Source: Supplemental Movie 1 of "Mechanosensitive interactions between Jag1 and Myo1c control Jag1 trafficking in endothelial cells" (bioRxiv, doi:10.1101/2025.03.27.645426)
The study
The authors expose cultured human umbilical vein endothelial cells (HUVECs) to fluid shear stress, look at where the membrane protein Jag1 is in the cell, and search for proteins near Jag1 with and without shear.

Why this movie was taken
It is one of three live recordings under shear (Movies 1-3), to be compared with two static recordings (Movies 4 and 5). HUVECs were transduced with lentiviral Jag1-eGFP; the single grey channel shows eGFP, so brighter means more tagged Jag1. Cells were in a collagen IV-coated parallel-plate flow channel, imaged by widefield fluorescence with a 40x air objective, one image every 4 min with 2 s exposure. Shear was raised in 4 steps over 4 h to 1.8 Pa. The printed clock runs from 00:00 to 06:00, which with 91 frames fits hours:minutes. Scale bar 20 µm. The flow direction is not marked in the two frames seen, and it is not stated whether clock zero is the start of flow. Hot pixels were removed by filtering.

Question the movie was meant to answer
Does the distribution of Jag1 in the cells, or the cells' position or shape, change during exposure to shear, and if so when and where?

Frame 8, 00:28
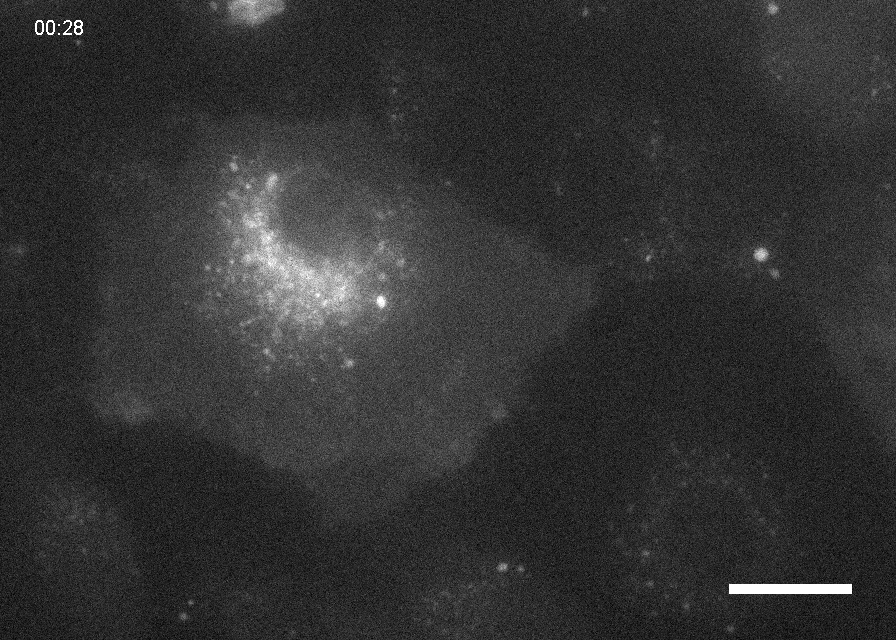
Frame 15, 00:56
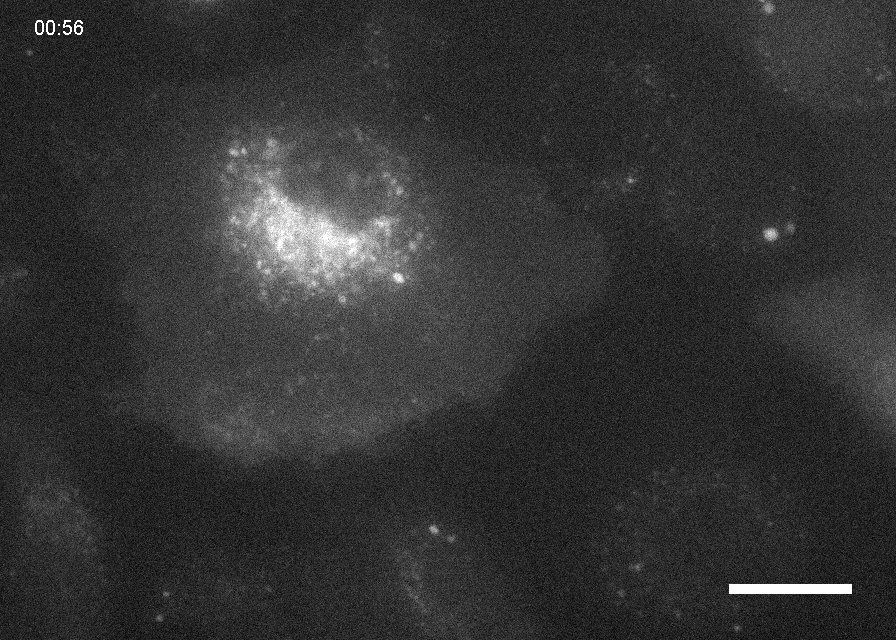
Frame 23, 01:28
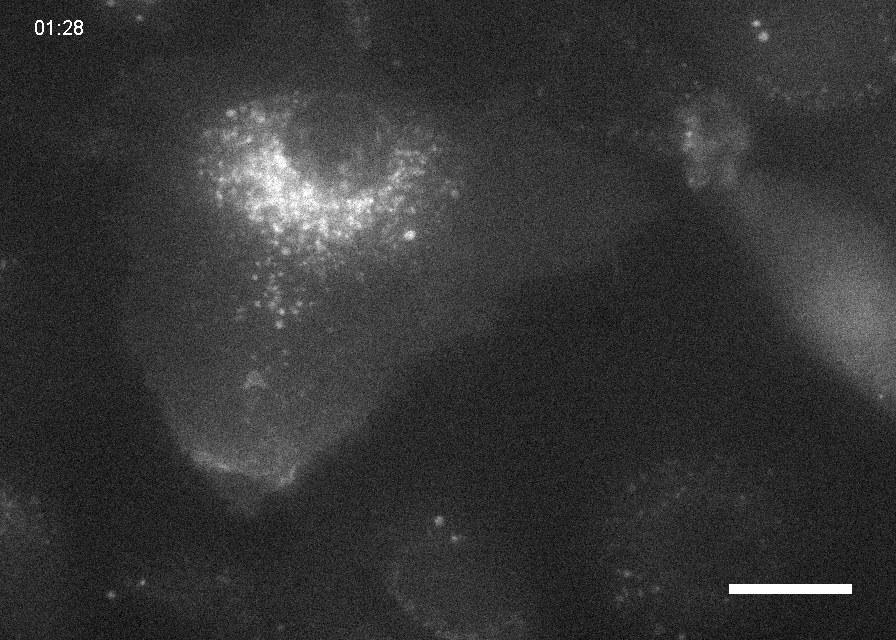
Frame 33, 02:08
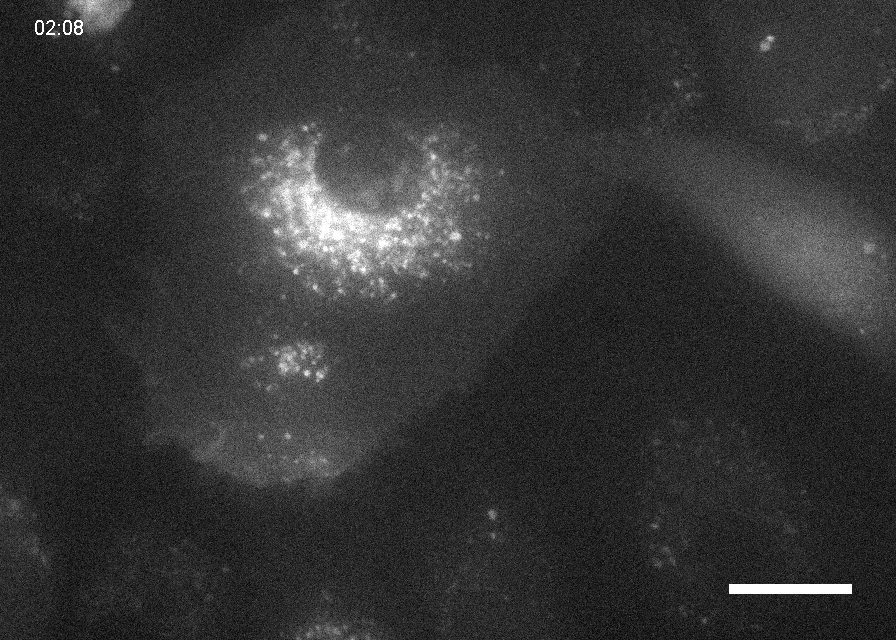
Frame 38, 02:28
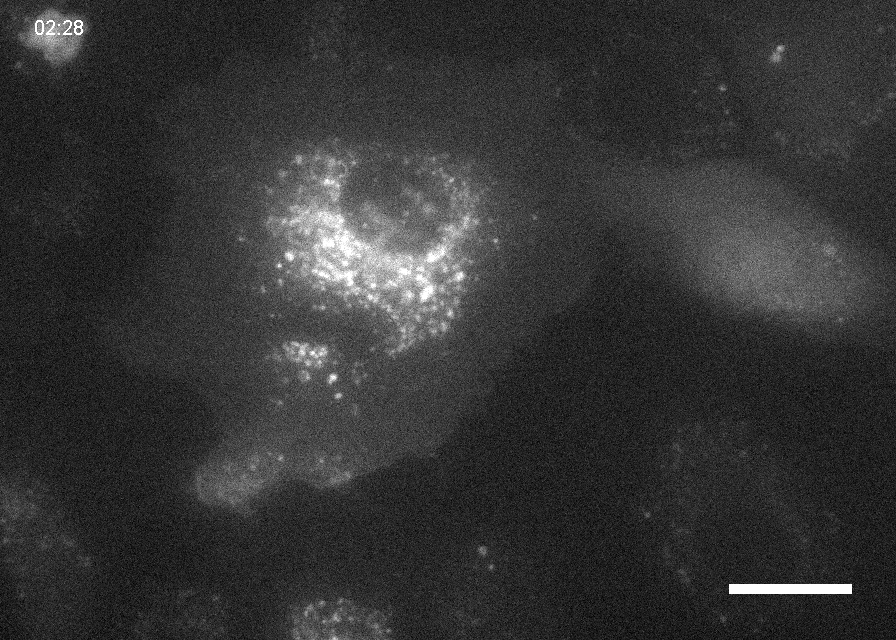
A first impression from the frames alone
Jag1 asymmetry appears about an hour before the cell reverses toward that side. Seen: the two margins are about equally bright at 00:28. By 00:40 the crescent lies downstream of the nucleus and the downstream margin is brighter, while the cell still moves upstream until about 01:08. It crawls toward the Jag1-bright side only from about 01:48. Inference: the Jag1 layout may be an early readout of a polarity switch (Golgi reorientation, directed delivery or local ruffling) rather than a result of downstream migration. Folded or thicker membrane at a retracting edge could produce the margin part without any sorting.

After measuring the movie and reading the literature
Jag1 at downstream margin brightens before cell turns
In one endothelial cell under flow, the tagged Notch ligand brightens at the downstream edge before the cell body turns to crawl that way, as the source paper already says, but the ligand crescent beside the nucleus was on that side from the start and did not forecast the turn.

The deciding test, Jag1 against a membrane marker over many cells, cannot be run on these movies: there is one channel and one clean reversal. What follows describes one cell, with looser comparisons.

The cell carries Jag1-eGFP while flow runs down the image. Its body first moves upstream, then turns and crawls downstream. The first reader proposed that Jag1 becomes asymmetric about an hour before the turn, at the margin and in the perinuclear crescent, and might read out a polarity switch.

The margin half is real. The downstream edge rises from 14-19 grey levels to 27-30 by about 01:00 while left and right edges stay flat. The brightest sector reaches nearly twice the median sector; the one static cell measured the same way never exceeds 1.37 times. The nucleus turns at 01:32-01:48. The edge moves sooner: after coarse drift correction it stands still until 00:56 and advances from 01:00, together with the strong brightening. Only a weaker rise comes 20-30 min earlier, and it is near the static range and coincides with a shared image step and a blurred frame. About 50 of 140 px of the upstream crawl is shared with neighbours or stage.

The crescent half fails in this cell. The signal is already downstream of the nucleus at clock 0 and only rotates. When the cell crawls downstream fast, the crescent is lateral. Its offset relates to earlier movement, whether measured by the nucleus or by the granules. Weak positive values at later lags cannot be tested with one reversal.

Movie 2 also brightens at its downstream tip before the body descends, though the tip is already extending. Movie 3 does not show the order: its tip is brightest when narrow and the body moves back. So 2 of 3 shear movies show margin before body. Thicker or ruffling membrane remains a serious rival; a dim thin sheet lies beyond the band.

The paper already states that Jag1 accumulates downstream and that cells then migrate with flow; Fig 1D-E shows this cell, and Fig 4E-F and Supplemental Fig 1 show fixed cells with downstream poles. Fixed-cell polarity is quantified in PMC13440619; protrusion leading the nucleus-Golgi axis is known in RPE1 (PMC8963884). What remains is a timing detail and a correction: the crescent did not forecast the turn.

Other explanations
1) Thicker, folded or ruffling membrane at the downstream edge without Jag1 sorting: about 0.4. For: patches look ruffle-like, a thin lobe is lost at frames 8-10 and a dim thin sheet lies beyond the band from frame 17; Movie 3 tip brightest when narrow; authors saw static reorganisation only when a protrusion retracted. Against: puncta appear inward of the band (frames 15-23); fixed endogenous Jag1 poles. The deciding test, ratio to a membrane marker, cannot be run. 
2) Golgi reorientation as an early switch: about 0.05. For: the crescent rotates downstream by frame 11. Against: already on that side at clock 0 and lateral (-82 to -97 degrees) at frames 53-59 of the fast downstream crawl. No Golgi marker. 
3) Artefact of drift, focus or scaling: under 0.05 for the strong brightening; more possible for the weak rise at frames 8-9, which coincides with the shared step and blurred frame 7.

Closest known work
Nearest: the source preprint 10.1101/2025.03.27.645426 (opened): same cell, same order, unquantified. PMC13440619 (opened by passages): Jag1 polarises in the flow direction in HAoEC and HUVEC at ~1 Pa, 24 h, quantified in fixed cells; no migration timing in the passages read. PMC12877406 (opened by passages): Notch1 moves to downstream membrane microdomains under flow, live, with puncta moving retrograde; different protein. PMC8963884 (opened by passages): RPE1, protrusion precedes trafficking by 19 +/- 11 min and the nucleus-Golgi axis follows later and is not instructive; no flow. PMC3798183 (abstract only): Golgi/MTOC upstream of the nucleus under strong shear. PMC11213468 (abstract only): caveolin-1 domains at the downstream end. Left as new: only the timing of edge against body in one cell, and that the crescent precedes neither.

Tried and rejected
One-threshold segmentation merged neighbours or lost the thin lamella (also frame 31), so edges were measured by column. Maximum-spot drift tracking jumped; replaced by patch matching, spread about 10 px per step. Unguided nuclear tracking in Movie 2 lost the cell and in Movie 5 failed; its Movie 2 correlation (0.48, opposite in sign) is discarded for that reason. Guided Movie 2 circles are too small and off-centre in several frames, so its offsets are only rough and the crescent there is judged by eye. Some Movie 3 granule and tip values belong to other structures. Because offset and nuclear velocity share the nuclear position, the test was repeated with granule velocity: same result. Positive correlations at +20 to +25 frames not accepted as prediction. The frame 65 crescent offset is cut by the image border.

